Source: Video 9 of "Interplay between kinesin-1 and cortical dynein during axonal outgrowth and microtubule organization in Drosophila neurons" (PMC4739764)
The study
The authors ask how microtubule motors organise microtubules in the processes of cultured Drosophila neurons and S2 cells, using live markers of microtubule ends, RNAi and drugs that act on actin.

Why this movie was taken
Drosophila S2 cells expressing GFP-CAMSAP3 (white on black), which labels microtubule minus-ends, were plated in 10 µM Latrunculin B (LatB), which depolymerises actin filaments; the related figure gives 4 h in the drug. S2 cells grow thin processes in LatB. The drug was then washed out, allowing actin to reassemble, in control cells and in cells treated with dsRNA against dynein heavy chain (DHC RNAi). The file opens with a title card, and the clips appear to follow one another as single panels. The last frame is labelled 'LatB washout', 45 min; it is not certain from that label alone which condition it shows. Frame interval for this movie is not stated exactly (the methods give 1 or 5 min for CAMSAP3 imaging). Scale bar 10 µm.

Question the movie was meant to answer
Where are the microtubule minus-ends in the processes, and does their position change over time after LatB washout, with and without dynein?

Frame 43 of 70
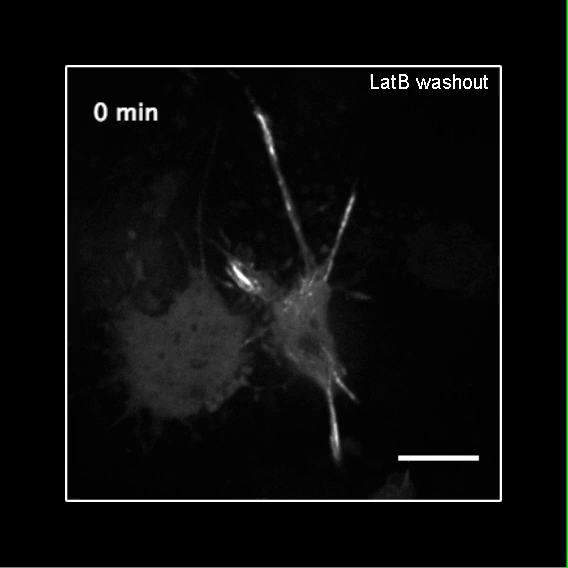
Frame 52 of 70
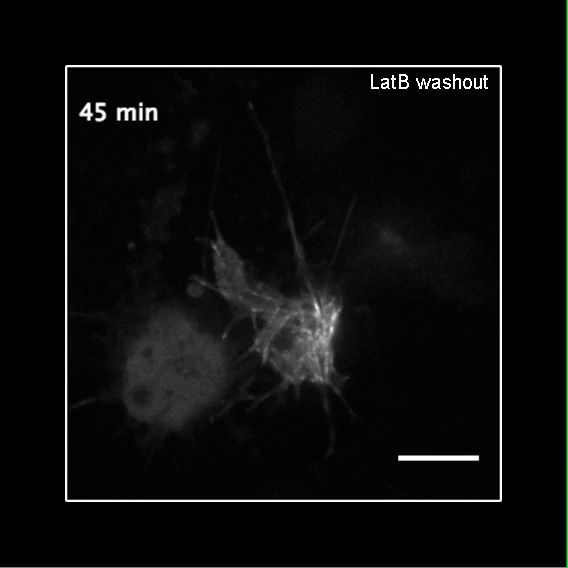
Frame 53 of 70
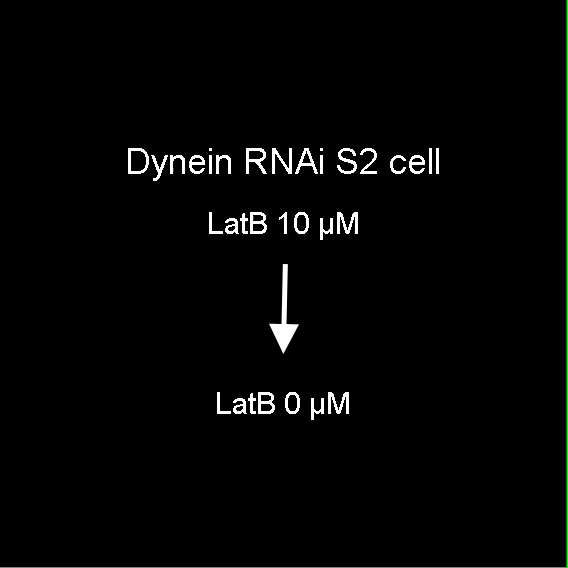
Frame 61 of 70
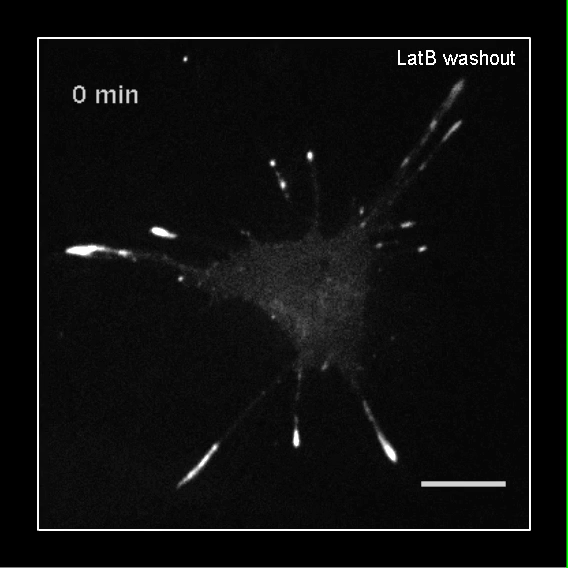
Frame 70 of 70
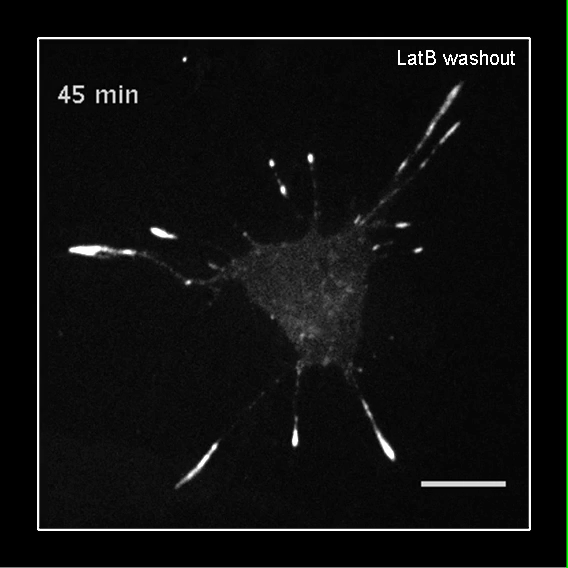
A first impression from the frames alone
The dynein-depleted array is nearly frozen in both directions, not merely unable to return. Frames: most caps and beads hold position for 45 min, with inner beads shifting less than about 1 µm. The control cell still in LatB moves streaks several µm outward and back over the same span. If kinesin-1 alone were still actively sliding, beads on the shafts should reach the tips. Inference: sliding has reached a jammed end state, the beads are anchored, or dynein contributes to mobility by opposing kinesin. It also means that failure to return could partly reflect immobility, not only loss of an inward force.

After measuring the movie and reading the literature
Dynein-depleted cell's microtubule ends barely move after washout
In one dynein-depleted fly cell, clusters of microtubule minus-ends shift by about 1 micrometre or less and then stay almost still, but in another such cell from the same paper one cluster clearly moves outward, so this stillness cannot yet be blamed on losing dynein.

What is missing comes first. There is one dynein-RNAi washout cell, it was not filmed in LatB beforehand, and no tubulin channel shows whether microtubules slide under still CAMSAP3 marks. The cause of the stillness is therefore untested.

The stillness itself is seen. In this cell 14 of 15 caps and beads end within 0.64 µm of their start, and the remaining bead moves 1.0 µm. By a brightness-independent profile match, 8 of 8 processes shift between +0.12 and -0.72 µm, with no more than 0.48 µm in any 10 min. The same front measure finds 5-6 µm in the control in LatB and 9-24 µm in the control after washout. Drift and repeated frames do not explain it, and texture in the cell body keeps changing. Saturation hides motion inside caps, a brightness step at the start may add to the first shift, and 5 min sampling misses fast motion.

'Frozen' needs a correction: 9 of 15 objects move inward by at least 0.25 µm, mostly in the first 15-20 min, then stop, while the footprint shrinks slightly. Contraction as actin returns or residual dynein could do this.

Does dynein loss freeze the array in both directions? The comparison offered, RNAi after washout against control in LatB, is unmatched. The nearest available clip is the DHC RNAi cell of Video 10, in LatB. Its left cap moves outward 2.7 µm in 10 min with a profile match of 0.94-0.98, similar to 2.8 µm in 6 min for the control there. But this is one of three processes: the top one shows no net shift before rapalog and the bottom one cannot be measured reliably. So outward motion can occur in a DHC RNAi cell, which weakens a general freeze but does not exclude it, and this cell lacks actin and had a shorter time in the drug.

I favour, at about 50%, an ordinary end state: kinesin-1 has pushed minus-ends to the tips and nothing pulls them back. The still shaft beads count against this and leave room for anchoring or bundling. The paper prints this cell with caps unmoved, says caps stay at tips, and calls LatB clusters static or pushing; in what I read it does not address shaft-bead stillness. The nearest other paper opened shows dynein RNAi stopping microtubule movement in nurse cells, where dynein is the driver. What is left as new is one cell's still shaft beads. Filming DHC RNAi cells in LatB and through washout, with photoconverted tubulin, would decide.

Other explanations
1. Locking of minus-ends when actin returns (anchoring, crosslinking, or a sliding brake), about 18%. For: shaft beads still, small shift then arrest. Against: control minus-ends leave freely after the same washout; no anchor marker; stillness before washout was not filmed.
2. Dynein needed for mobility both ways (first reader's strongest reading), about 12%. For: this clip; 1 of 3 Video 10 RNAi processes also without net shift before rapalog; in nurse cells dynein RNAi completely inhibits microtubule movement. Against: clear outward movement of one RNAi cap, though partial knockdown could explain it.
3. Cell choice or poor health, about 15%. For: n=1, different shape and contrast from controls. Against: body texture changes.
4. Display artefact, about 5%. For: saturated caps. Against: unsaturated beads and brightness-independent profiles are still; duplicates and drift excluded.

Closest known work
PMC4739764 (source, opened): same cell, caps stay; does not discuss still shaft beads or lost outward motion.
PMC8896832 (opened at passages), nearest other paper: dynein RNAi completely inhibits microtubule movement within Drosophila nurse cells. Same: still microtubules after dynein loss. Differs: there dynein is the driver; here kinesin-1 should still slide microtubules.
PMC9635824 (abstract opening only): dynein fuels retrograde microtubule flow in vertebrate neurites.
PMC7021487 (abstract opening only): kinesin-6 inhibits sliding in Drosophila; a possible brake.
PMC4943857 (abstract opening only): Shot anchors Patronin at the oocyte cortex; a possible anchor.
Left as new: only that shaft beads as well as caps are still after washout, in one cell.

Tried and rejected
Drift, duplicate frames and a fixed cell: not supported. NE front at threshold 180: brightness-step artefact. Bottom-process movement in Video 10 (1.5 µm by threshold): withdrawn, because a second threshold is not monotonic and profile matching fails. Profile matching restricted to distal parts of the bottom and top processes gave no valid value. In Video 10 after rapalog the left profile match jumps to an inner bead (-1.5 µm at 8 min) as the cap dims and display brightens; not interpreted as return. Video 8 (EB1) was viewed, not tracked; Video 2 is a cell without processes. Eight searches were run; none returned a paper on arrest in both directions in S2 processes.

